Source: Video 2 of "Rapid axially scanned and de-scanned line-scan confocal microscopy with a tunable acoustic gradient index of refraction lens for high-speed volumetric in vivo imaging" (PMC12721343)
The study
The authors build a line-scan confocal microscope with an acoustically driven lens that sweeps the focus through depth at 70 kHz, so that each camera frame is a projection through a volume. They test it on beads, cleared brain slice, cultured heart cells and mouse cortical vessels.

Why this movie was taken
It is part of the in vitro test on living cells. Cardiomyocytes isolated from neonatal C57BL/6 mice and cultured in a dish are loaded with Fluo-3 AM, a calcium indicator (greyscale, brighter when calcium rises). Single panel, 40x water objective, lens on; depth is merged, so there are no separate z planes. The field is probably the paper's second one, described as containing multiple cell aggregates; individual objects are not labelled. No treatment is described. Camera rate stated as 30 Hz for 10 s; the file has 280 frames and no printed clock. Scale bar 20 µm.

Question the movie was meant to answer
How do calcium signal and cell boundary position behave over time in the different parts of the field, and how do they relate to each other?

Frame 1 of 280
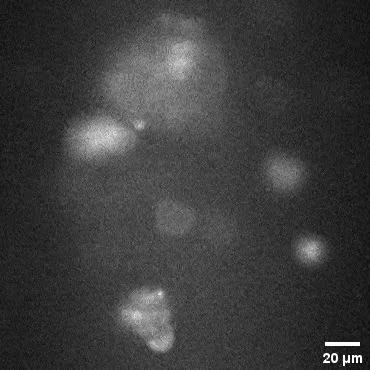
These are neonatal mouse heart cells, which in culture often beat without outside pacing. In cardiomyocytes generally, an action potential opens L-type calcium channels, and the entering calcium triggers further release from the sarcoplasmic reticulum through ryanodine receptors. Neonatal cells, with immature stores, lean more on entry across the membrane. Calcium binds troponin C and the myofilaments shorten; SERCA and the sodium-calcium exchanger then clear it and the cell relaxes. Gap junctions can make touching cells fire together. Fluo-3, trapped inside after esterases cleave its AM group, reports the calcium step, while boundary movement reports contraction, so the movie can test whether the two are linked and whether separate groups share a rhythm.

The cells here sit as a broad, dim cluster about 70 µm across, a brighter oval body at its edge, a compact lobed aggregate apart from them, and several isolated rounded bodies about 20 µm wide. The rounded ones are probably poorly spread cells, and some may not be myocytes. Brightness differs strongly between them, but Fluo-3 is not ratiometric and depth is merged, so dye loading and thickness could explain this as well as calcium. One frame cannot show who is at rest or mid-beat; changes within each cell will.

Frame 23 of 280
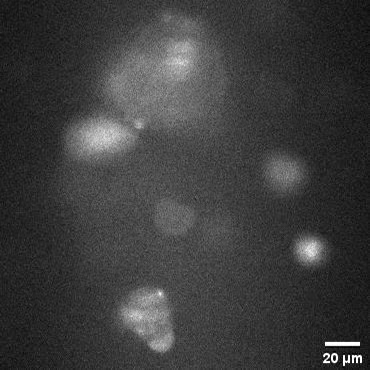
The smallest bright rounded cell, isolated from the others, fires a calcium transient on its own. Its Fluo-3 signal is steady through frame 12, jumps across the whole cell by frame 16 (within about 0.13 s at 30 Hz), is still high at frame 19, and has mostly fallen by frame 23, though it remains slightly above its starting level. A fast, cell-wide rise with a slower return suits a spontaneous action potential opening L-type channels, probably with store release, followed by clearance through SERCA and the sodium-calcium exchanger. Spontaneous store release alone is possible, as a wave crossing so small a cell could be missed.

The cell's centre and outline do not clearly shift; its wider look at the peak can come from brightness alone. Calcium therefore rises without resolvable shortening, perhaps because a rounded cell has poorly organised myofibrils. The other cells and aggregates show no matching flash, so this cell is not sharing a beat with them.

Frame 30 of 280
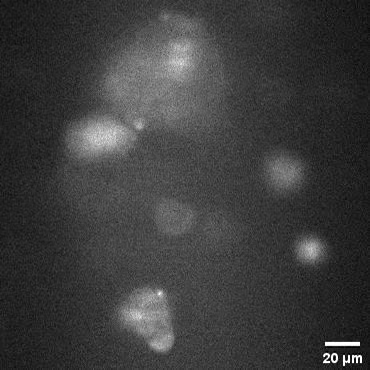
The large cluster now fires its own brief calcium transient, and its parts fire together. Between frames 23 and 24, Fluo-3 rises along its flank beside the oval body, in a strip at its far edge and around the small beads where it meets the oval body. These sites lie up to about 50 µm apart yet rise within one frame (about 33 ms). That is too fast for a typical calcium wave (roughly 50–100 µm/s in isolated ventricular cells [PMC13754233]), so an action potential spreading through gap junctions is more likely. The signal is fading by frame 27 and near baseline by 28, consistent with rapid clearance. The middle changes little, perhaps because unresponsive cells or merged depth dilute the signal.

The bead at the junction moves 1–2 µm toward the cluster, furthest at frame 25, then returns. The cluster's border opposite the flank also draws inward by about 1.4 µm, furthest around frame 27 and back by 30. Movement from both sides shortly after the calcium rise fits contraction of the cluster as a whole. The oval body does not flash and barely moves. The isolated cell, which fired about 0.3 s earlier, keeps dimming independently.

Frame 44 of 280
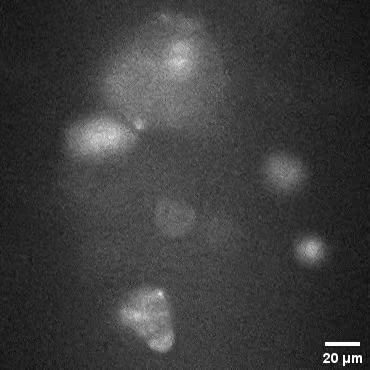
The large cluster fires a second calcium transient, and the same sites take part: the flank beside the oval body, the strip at the far edge and the beads at the junction. Fluo-3 there is near baseline through frame 37, high in all three by frame 39 and mostly down by frame 42. The first transient began at frame 24, so the interval is about 0.5 s, or roughly two beats per second if it holds. Recurrence at the same separated sites supports a shared electrical trigger, probably a pacemaking cell exciting its neighbours through gap junctions, though two beats cannot establish a rhythm.

Contraction repeats as well. The junction bead is 1–2 µm toward the cluster at frames 39–40 and home by about 42, and the border opposite the flank draws in by about 1.4 µm, furthest around 41–42, while Fluo-3 is already falling. Force therefore probably outlasts the calcium peak.

The small isolated cell does not refire in the roughly 0.9 s since its transient, so it is not following the cluster. The oval body and lobed aggregate also stay steady.

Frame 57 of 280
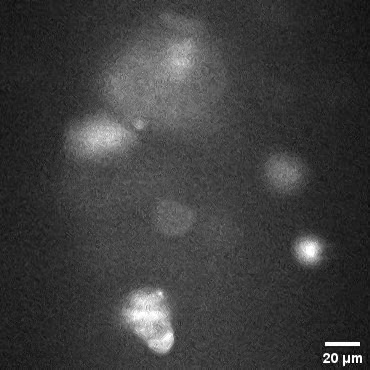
The lobed aggregate fires its first aggregate-wide transient of the movie. Its Fluo-3 signal is at baseline through frame 55, rises faintly in a patch of its middle about 10 µm wide at 56, and is high through most of its lobes by 57. Filling some 30 µm within about a frame again suggests a shared action potential rather than a slow wave, and the early patch may be where it began. The pointed corner has not yet brightened at 57. The aggregate therefore looks narrower there, but the rim does not darken as it would if the corner had clearly moved away, so this is probably uneven calcium rather than shortening. The bright spot is still at its resting place, so calcium has risen before any clear contraction.

The small isolated cell refires, roughly 1.3 s after its first transient. This time the rise is not cell-wide at once: it starts off-centre around frames 52–53 and reaches the opposite side about 0.1 s later. That is roughly 75 µm/s, within the 50–100 µm/s reported for store-release waves in isolated ventricular cells [PMC13754233]. A calcium wave from the sarcoplasmic reticulum is therefore a strong alternative to an action potential for this beat. The side not yet reached stays in place. The cell leads the aggregate by about 0.1 s, but the two do not touch and its first transient had no partner, so coincidence is likely.

The large cluster shows no flash near frame 53, so the two-per-second rhythm suggested earlier did not hold.

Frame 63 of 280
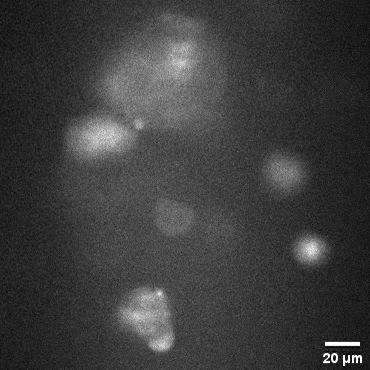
The lobed aggregate completes its beat, and its contraction follows its calcium. Fluo-3 peaks across all its lobes at frame 58, including the corner that lagged at 57, drops steeply by frames 59–60 and then declines more slowly to near its earlier level by 63. The bright spot at its margin is still home at 57, moves inward by about 0.7 µm at 58–59 and about 1 µm at 60, and is back by 62. The margin it leaves darkens at 59–61 although the rest of the aggregate is still brighter than at rest, so this is real movement and not an effect of brightening.

Displacement therefore peaks about two frames (roughly 70 ms) after Fluo-3. That is the order expected when calcium binds troponin C before force develops. SERCA and the sodium-calcium exchanger then clear calcium, with elastic recoil probably restoring shape. The lowest lobe dims last, so clearance or dye buffering may differ between its cells.

The small isolated cell stays bright through frame 60 and remains only partly recovered at 63. Its slower decay suggests weaker clearance or stronger dye buffering, and it shows no established shortening. The large cluster shows no clear transient.

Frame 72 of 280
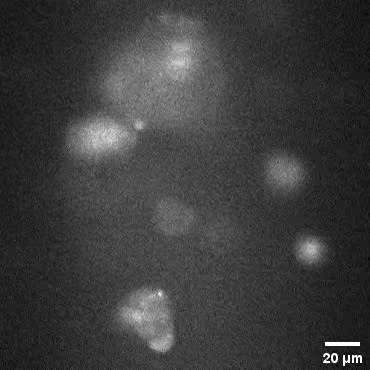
The large cluster fires a third calcium transient, again as a unit. Fluo-3 is at baseline at frame 65, rises together at 66 in the flank, far-edge strip and junction beads, and is high in all three at 67. Onsets near frames 24, 38 and 66 give intervals of about 0.47 and 0.93 s, nearly 1:2. This qualifies my earlier rejection of the two-per-second rhythm: a pacemaker may have kept time while one beat failed to spread, though irregular firing could give the same three beats.

The flank is nearly recovered by 69, while the second junction bead remains visible until 71. This suggests slower clearance or stronger dye buffering there. The first bead is drawn about 2 µm toward the cluster at 67 and returns by 70–71, as far as in the earlier beats. The border opposite the flank follows, drawn in by about 1 µm around 69–71. The contraction is therefore of similar size from beat to beat, and its far side shortens later than the junction.

The small isolated cell keeps dimming without refiring, a recovery lasting about 0.5 s, and the lobed aggregate stays quiet, so neither follows the cluster's beat.

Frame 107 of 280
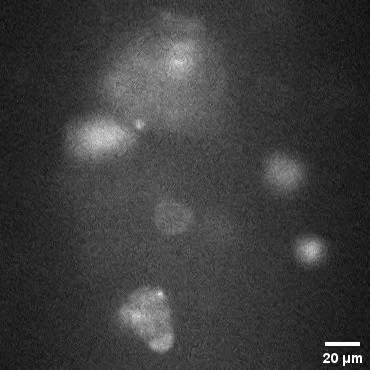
The large cluster fires a fourth calcium transient. Its flank, far-edge strip and junction beads are at rest at frame 80, rise together at 81, peak at 82 and are largely recovered by 84–85. The onset comes about 0.5 s after the last, so the short interval between the first two beats returns. The junction bead is drawn 1–2 µm toward the cluster at 82–83 and the opposite border follows by about 1.5 µm at 84, again after the calcium peak. No further cluster beat follows by 107, nearly 0.9 s later, so short intervals and long pauses alternate.

The small isolated cell fires its third calcium transient and again recovers alone. Fluo-3 is at baseline at frame 84, slightly raised at 88–89, highest across the whole cell near 93, still high at 95, mostly down by 101 and near its starting level by 107. Onsets near frames 14, 53 and 89 are roughly 1.2–1.3 s apart. That regularity, with no touching neighbour, suggests an intrinsic pacemaker, probably a membrane or store-calcium clock. One side again leads slightly, which leaves a short store-release wave possible. The cell's outline shows no clear shortening.

The lobed aggregate does not beat as a whole, favouring coincidence for their earlier near-joint firing.

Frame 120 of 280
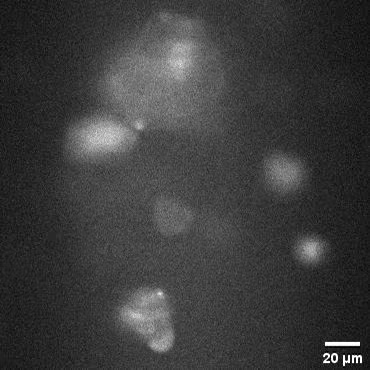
The large cluster fires another calcium transient as a unit. Fluo-3 is at baseline at frame 113, starts to rise at 114, peaks at 115 in the flank, the far-edge strip and the second junction bead, is mostly down by 118 and near rest by 120. Five beats from the same separated sites strengthen the case for a shared action potential, probably carried by gap junctions.

At 116 the first bead sits about 2 µm toward the cluster, one frame after the calcium peak, and it is back near rest by 118–119. The border opposite the flank is drawn in furthest around 118–119, by about 1.4 µm. Contraction therefore again trails calcium and lasts longer on the side away from the junction.

The last onset was at frame 81, so the cluster paused for about 1.1 s, its longest gap so far and slightly more than twice the short interval. A fixed 0.47 s clock with skipped beats would have fired near 109 instead. Irregular or drifting pacing, with or without a failed beat, now seems likelier.

The small isolated cell and lobed aggregate stay quiet, so both remain independent of this beat.

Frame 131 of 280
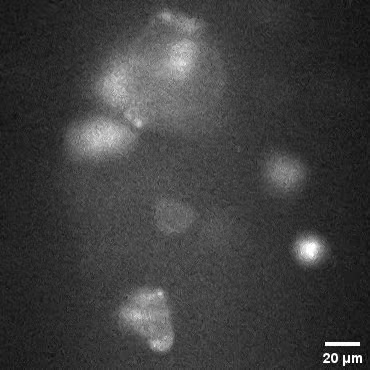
The small isolated cell fires its fourth calcium transient, and close to its peak the large cluster beats too. In the small cell, Fluo-3 is near baseline at frame 125, slightly raised at 127, clearly up at 129 and far brighter at 131. Onsets near frames 14, 53, 89 and 127 keep its 1.2–1.3 s rhythm, strengthening the case for an intrinsic pacemaker. The gradual foot recurs, and part of it is spatial: at 128–129 the rise occupies the centre and one side, and the opposite side follows one to two frames later. This spread within the cell could be a calcium wave from the store, so a calcium clock is as good a candidate as a membrane one. The side not yet reached does not move.

The cluster is at rest at 129, but its flank, far-edge strip and junction beads are all raised at 131. This onset follows the last by about 0.5 s, so the short interval returns after the 1.1 s pause. A pacemaker that stalls or resets, or a beat that fails to spread, could explain the pause. The first bead has shifted by only about 1 µm, so contraction is just beginning.

The two do not touch and have fired apart before, so their overlap is probably coincidence. The lobed aggregate shows only a faint, local brightening in its upper part at 128–130, with no aggregate-wide beat.

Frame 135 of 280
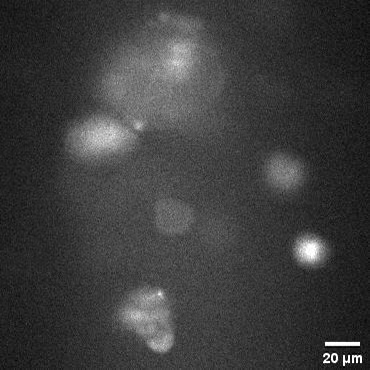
The large cluster finishes its beat, and its movement lags its calcium. The flank's Fluo-3 is highest at frame 131, lower at 132 and mostly recovered by 133. The first junction bead is about 1 µm toward the cluster at 131, farthest at roughly 2 µm at 132, and nearly home by 134. The lag fits calcium binding troponin C before force develops, and resolves the contraction I left open at 131. The bright patch inside the cluster shifts by about 0.8 µm toward the flank, and the border on its far side draws in by 1–2 µm, both farthest around 133–134. These movements point into the cluster, so they are contraction and not yet relaxation, and the far side is still shortened while the junction is already releasing. Later activation, slower relaxation or slack between cells could cause that spread.

The second bead stays raised to 132–133, and the far-edge strip dims gradually through 134–135, so recovery differs between sites although onset is shared; local clearance or dye buffering could explain this.

The small isolated cell remains near its peak through 135 without clear shortening, again slower than the cluster. The oval body and lobed aggregate show no transient.

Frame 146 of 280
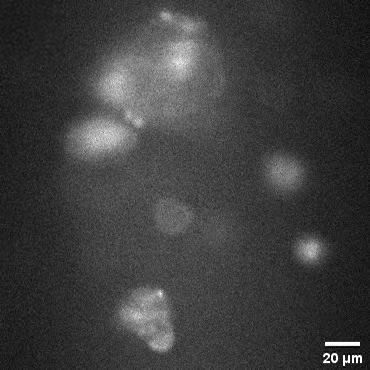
The large cluster fires again as a unit: Fluo-3 is at rest through frame 144 and high by 146 in the flank, the far-edge strip and the second junction bead. This is the third beat in a row spaced by about 0.5 s, after onsets near 114 and 130. The cluster therefore has stretches of roughly two beats per second separated by longer pauses. A pacemaker whose period drifts, with occasional beats that fail to spread, fits this, though irregular pacing does too.

The first bead is already about 2 µm nearer the cluster at 146, consistent with shortening. The bright patch inside the cluster also brightens, so it probably shares the calcium rise, though contraction could concentrate its dye.

The small isolated cell recovers from its fourth transient, falling quickly to about frame 141 and then slowly, without refiring. Its slow tail overlaps the cluster's new beat, so their near-joint firing did not repeat, favouring coincidence. The oval body shows no transient. The lobed aggregate brightens briefly over about 10 µm of its middle at 137–138, by some 15%. This is local calcium release that does not spread to the whole aggregate.

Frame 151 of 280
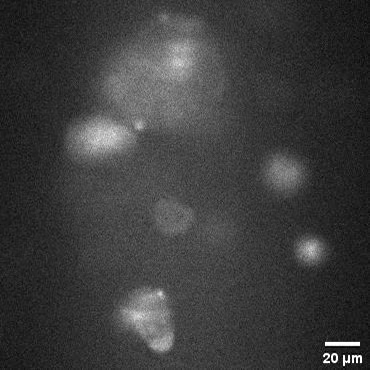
The large cluster finishes its beat and relaxes, and movement again trails calcium. Fluo-3 in the flank has already dropped by frame 147 and is near rest by 148, whereas the first junction bead stays about 2 µm toward the cluster through 147, is partway back at 148 and home by 149. This repeats the lag seen around frames 131–134. Calcium leaves the cytosol through SERCA and the sodium-calcium exchanger before the myofilaments have fully released their force, so shortening probably outlasts the transient slightly. The far side repeats its later timing: the bright patch is displaced about 0.7 µm toward the flank and the border beyond it 1–2 µm inward, farthest around 148–150 and home by 151. Contraction therefore reaches across the cluster and is last to release away from the junction.

Recovery of calcium keeps its site-to-site order: the flank fades first, the second bead by about 149, and the far-edge strip last, by 149–150. That repetition suggests a stable local difference in clearance or dye buffering.

The lobed aggregate's lowest lobe brightens by about 14% at 149–150 over a spot some 5 µm across, without an aggregate-wide beat, so this is probably local store release. The oval body and small isolated cell show no new transient, so the cluster's beat stays confined to it.

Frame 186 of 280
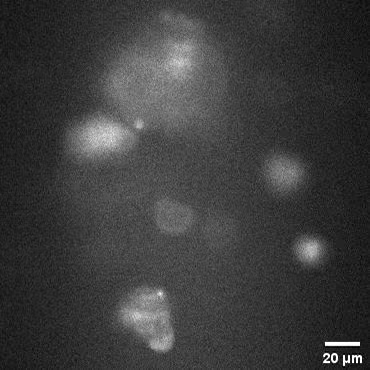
The large cluster beats once in this stretch, and the small isolated cell fires just after it. In the cluster, the flank, far-edge strip and junction beads are at rest at frame 163, rise together at 164, peak at 165 and are mostly recovered by 168. The interval is about 0.6 s, a little longer than the three before it. The junction bead is drawn about 2 µm in at 165, and the opposite border about 1.3 µm around 166–167, so contraction again outlasts the calcium peak. No other cluster beat occurs by 186.

The small cell's fifth transient is at most slightly raised at 168–169, brightest across the cell near 174–175, mostly down by 180 and close to its starting level by 186. Its rise again starts toward one side and crosses the cell within about two frames. The interval of about 1.4 s keeps its rhythm roughly, and a fifth beat without a touching neighbour strengthens the case for an intrinsic pacemaker, though a membrane clock and a store-calcium clock would look alike here. Its centre stays fixed at the peak, so raised calcium again produces no resolvable shortening.

The lobed aggregate does not beat, but its lowest lobe brightens by about 17% at 176–177 in the same small spot as at 149–150. Repetition at one site suggests a local release site or a single cell that fails to excite its neighbours. The oval body shows no transient.

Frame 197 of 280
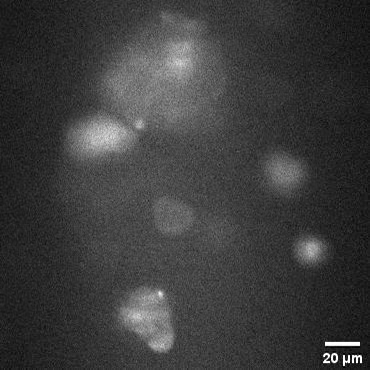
The large cluster fires another calcium transient as a unit. Its flank and far-edge strip, at rest at frames 186–187, are both bright with Fluo-3 at 188 and peak at 189, and signal also rises beside the first junction bead. These are the same separated sites as before, again favouring a shared action potential.

Movement again follows calcium. The first bead has barely moved at 188, when the flank is already near its peak. By 190 the flank has faded substantially and the bead sits 1.5–2 µm toward the cluster; it is mostly back by 191–192 and home by about 193. The border opposite the flank is drawn in furthest around 191–192, by about 1.5 µm. This recurring order strengthens the link to myofilament shortening. The second bead again outlasts the flank, remaining faintly visible at 191, which supports a stable local difference in recovery.

The last onset was about 0.8 s earlier, and the intervals since frame 131 have lengthened from 0.5 to 0.6 to 0.8 s. Progressive slowing of the pacemaker fits this better than a fixed clock with skipped beats, since 0.8 s is not a multiple of 0.5 s. The small isolated cell, oval body and lobed aggregate do not join.

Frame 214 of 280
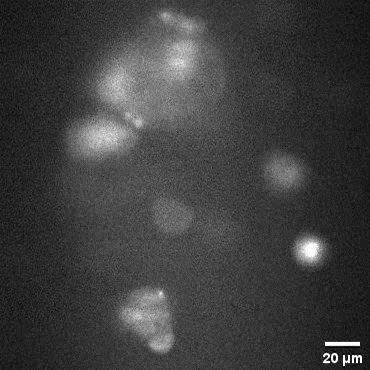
The small isolated cell and the large cluster fire close together again, as they did near frame 131, but each keeps its own timing. The small cell's Fluo-3 signal is at baseline through frame 205, at most slightly raised at 208, clearly up at 211 and far brighter at 214. The rise leads on one side by about two frames, so it again spreads within the cell. This sixth transient comes about 1.3–1.4 s after the fifth, so its intrinsic rhythm holds, and its centre again stays within about 1 µm.

The cluster is at rest through 212, then bright in the flank, far-edge strip and second bead at 214. No beat occurs between 191 and 212, so the gap of roughly 0.85 s is real. It continues the longer spacing of the previous beat, supporting slowed pacing, though failed propagation remains possible. The first bead is already 1–1.5 µm toward the cluster, suggesting early contraction.

With two independent rhythms, occasional overlap is expected. The oval body shows no transient. The lobed aggregate has no general beat, but its lowest lobe brightens by about 18% at 203–205, at the spot that fired near 149 and 176. These three events are about 0.9 s apart, so the site may have its own slow release cycle, which does not excite the rest of the aggregate.

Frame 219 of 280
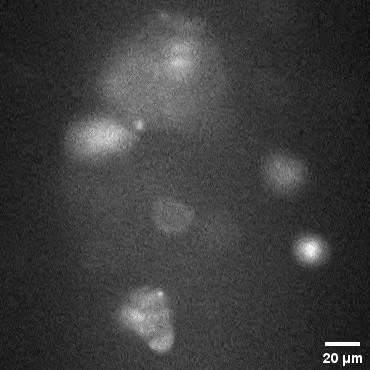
The large cluster completes its beat and relaxes, with movement outlasting calcium once more. Fluo-3 in the flank has already fallen at frame 215 and is close to rest by 216–217. The first junction bead is farthest toward the cluster at about 215, roughly 1.5–2 µm, and is back near rest by 217. The one-frame lag is small, but it matches the earlier beats and fits myofilaments still bearing force as SERCA and the sodium-calcium exchanger lower calcium.

Recovery again runs from flank to second bead (gone by 217) to far-edge strip (still fading at 218–219). This order now recurs often enough to look like a lasting local property, probably clearance, calcium release or dye buffering.

The small isolated cell holds its peak to about 216 and dims only modestly by 219, with its centre fixed. Having started earlier, it is still high after the cluster has recovered, so the two handle calcium at different speeds. The lobed aggregate shows only a faint local rise in its middle at 218–219, with no general beat, and the oval body shows no transient.

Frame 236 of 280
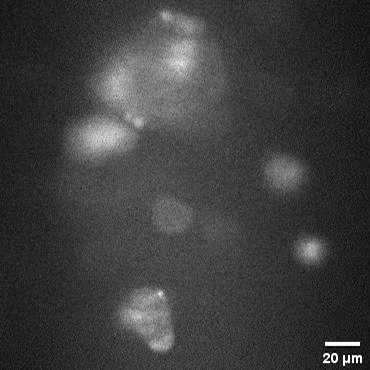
The large cluster fires again as a unit. Its flank, far-edge strip and second junction bead rest through frame 234 and are bright with Fluo-3 by 236, with the inner patch also brighter. The first bead already sits about 1.5 µm toward the cluster, so shortening has probably begun.

The last onset was near 213, giving an interval of about 0.7 s with no beat between. After gaps of about 0.5, 0.6, 0.8 and 0.85 s, the spacing has begun to shorten again, and these values are not multiples of one period. Pacing that slows and quickens gradually therefore fits better than a fixed pacemaker with failed beats. Membrane and calcium clocks in the pacing cells could both vary this way.

The small isolated cell recovers from its sixth transient, falling mostly by 222 and then slowly, without refiring when the cluster does. Its earlier overlap with the cluster therefore did not carry over. The lobed aggregate and oval body show no general transient.

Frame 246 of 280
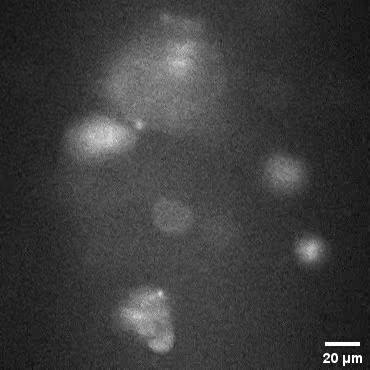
The large cluster completes its beat and relaxes as calcium leaves the cytosol. Fluo-3 in its flank falls by half at frame 237, is mostly down at 238 and near rest by 239, while the far-edge strip fades more gradually until about 241. The second junction bead is only faint at 238 and gone by 239, so its recovery is hard to separate from the flank's this time. The strip's late fading recurs, again suggesting a lasting local difference in clearance or dye buffering.

The first bead reaches its farthest point, about 2 µm toward the cluster, at 237, when the flank has already passed its peak. It is still displaced by more than 1 µm at 238 and home by about 240–241. The border opposite the flank is drawn in furthest around 239–240, by about 1.5 µm. Force therefore outlasts most of the flank's transient, as in earlier beats. No further beat appears by 246, which is too early to test the pacing.

The small isolated cell is at most slightly brighter at 246. Its 1.3 s rhythm predicts an onset near 248, so this may be the slow foot of its next transient. The oval body stays quiet, and the lobed aggregate shows only a faint local rise in its upper part at 238–239.

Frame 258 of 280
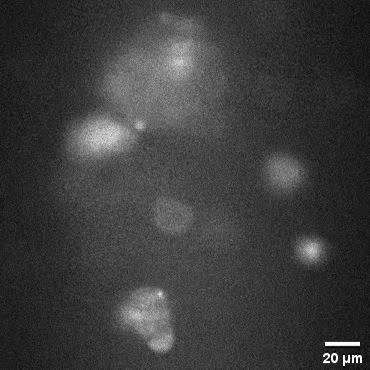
The large cluster fires again as a unit. Its flank, far-edge strip and second junction bead are at rest at frame 250 and bright with Fluo-3 at 252, and the inner patch brightens with them. The previous onset was near 235, so this interval is about 0.5–0.6 s after one of 0.7 s. That return to a shorter gap favours variable pacing over steady slowing.

Contraction again outlasts calcium. The first bead is already 1.5–2 µm toward the cluster at 252–253, still displaced by more than 1 µm at 254, when the flank has mostly recovered, and home by 256–258. At the junction the delay is a frame or less this time, but on the far side it is clear: the bright patch and the border beyond it are drawn in furthest around 255–256, by about 0.7 and 1.5 µm. Myofilament force therefore probably outlasts the calcium peak.

The small isolated cell has not produced its expected transient by 258, about 1.6 s after its last onset. The slight brightening at 246 was thus not a foot leading promptly to firing, and its 1.3 s rhythm is less fixed than I thought; its pacemaker may approach threshold more slowly this time. The lobed aggregate and oval body stay quiet.

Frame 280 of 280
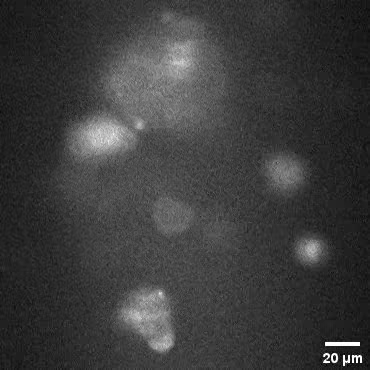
The small isolated cell fires its delayed seventh calcium transient and recovers alone. Its Fluo-3 signal is near baseline at frame 258, far brighter by 262, highest at 265, partly down by 269, mostly down by 273 and close to its starting level by 280. The rise again leads slightly on one side, at 260–261, before filling the cell. The onset, near 259–261, comes about 1.6–1.7 s after the last, against 1.2–1.4 s for earlier intervals. Its intrinsic pacemaker probably reached threshold more slowly this time, through membrane currents or store refilling; one long interval cannot show lasting slowing. Its centre stays within about 1 µm, so calcium again rises without resolvable shortening.

The large cluster stays silent to the end, and its first bead stays at rest. No beat occurs in the roughly 0.95 s since its last onset, one of its longest pauses. The lobed aggregate has no second general beat, but its lowest lobe brightens locally again at 278–279. Across the movie, calcium and movement are linked in the cluster and in the aggregate's one beat but not in the small cell, and the groups share no common pacemaker.

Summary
These neonatal heart cells beat without any described pacing, and three units keep separate timing (times assume 30 Hz). The large cluster fires twelve calcium transients, near 0.8, 1.3, 2.2, 2.7, 3.8, 4.3, 4.8, 5.5, 6.3, 7.1, 7.8 and 8.4 s, and is silent for the last second. Its flank, far-edge strip and junction beads brighten within about one frame over some 50 µm, so an action potential probably spreads through gap junctions. Fluo-3 in the flank largely recovers within about 0.1 s. With every beat the first junction bead is pulled 1–2 µm inward and the opposite border draws in by about 1–2 µm. The small isolated cell fires seven slower transients, with onsets near 0.4, 1.7, 2.9, 4.2, 5.6, 7.0 and 8.6 s, mostly 1.2–1.4 s apart, which suggests an intrinsic pacemaker. The lobed aggregate beats once as a whole, near 1.9 s, contracting and relengthening by 2.1 s, and otherwise shows only small local calcium rises. The oval body never visibly fires. The underlying cycle, calcium entry and store release followed by clearance through SERCA and the sodium-calcium exchanger, is known from other work; Fluo-3 shows only its calcium result.

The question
The movie answers this largely. In the large cluster, calcium and boundary movement are linked in all twelve beats. The bead is farthest in up to about one frame after the flank's Fluo-3 peak, and the border and inner patch on the far side about two to three frames after it. In the lobed aggregate, Fluo-3 peaks at 58 and a bright spot at its margin moves inward by about 1 µm, farthest at 60 and back by 62, so calcium leads there too; the apparent indrawing of the corner at 57 is probably its late brightening. The smaller local calcium rises in the aggregate bring no clear boundary movement. In the small cell, calcium rises with no resolvable shortening. Merged depth could hide axial movement, brightening distorts outlines, and 33 ms frames barely resolve the bead's lag.

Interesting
1. The small cell raises calcium repeatedly without visible shortening. In most of its beats the rise starts off-centre and takes about one to three frames to cross the cell. In the second it takes about 0.1 s (roughly 75 µm/s), within the 50–100 µm/s reported for calcium waves in isolated ventricular cells [PMC13754233]. Its clock may therefore be store release rather than membrane currents, though the first beat was nearly uniform. I am fairly sure of the pattern and unsure of the cause. Ryanodine against HCN or L-type channel blockers would test the clock; staining for alpha-actinin and troponin, plus depth-resolved imaging, would test the missing shortening.

2. The lobed aggregate beats as a whole only once but brightens locally many times. One spot about 5 µm across in its lowest lobe rises by 14–18% at 149–150, 176–177 and 203–205, about 0.9 s apart. Local store release that fails to trigger its neighbours is the likeliest reading. I am fairly sure the events are real and unsure of their origin. Ryanodine and voltage imaging would test it.

3. Sites in the cluster rise together but recover in a largely repeated order, flank first and far-edge strip late, and its far side shortens later than its junction. This may reflect local SERCA or exchanger activity, dye buffering or mechanical slack. I am moderately sure. Ratiometric dye, thapsigargin and exchanger block would test it.

4. The cluster's intervals run about 0.5, 0.9, 0.5, 1.1, 0.5, 0.5, 0.6, 0.8, 0.9, 0.7 and 0.5 s, with no hidden beats in between. The later ones drift gradually, which favours variable pacing; the two early long gaps, near twice the short one, could be failed propagation. Voltage imaging with gap-junction block would distinguish these, and could show whether the silent oval body is uncoupled or inexcitable.

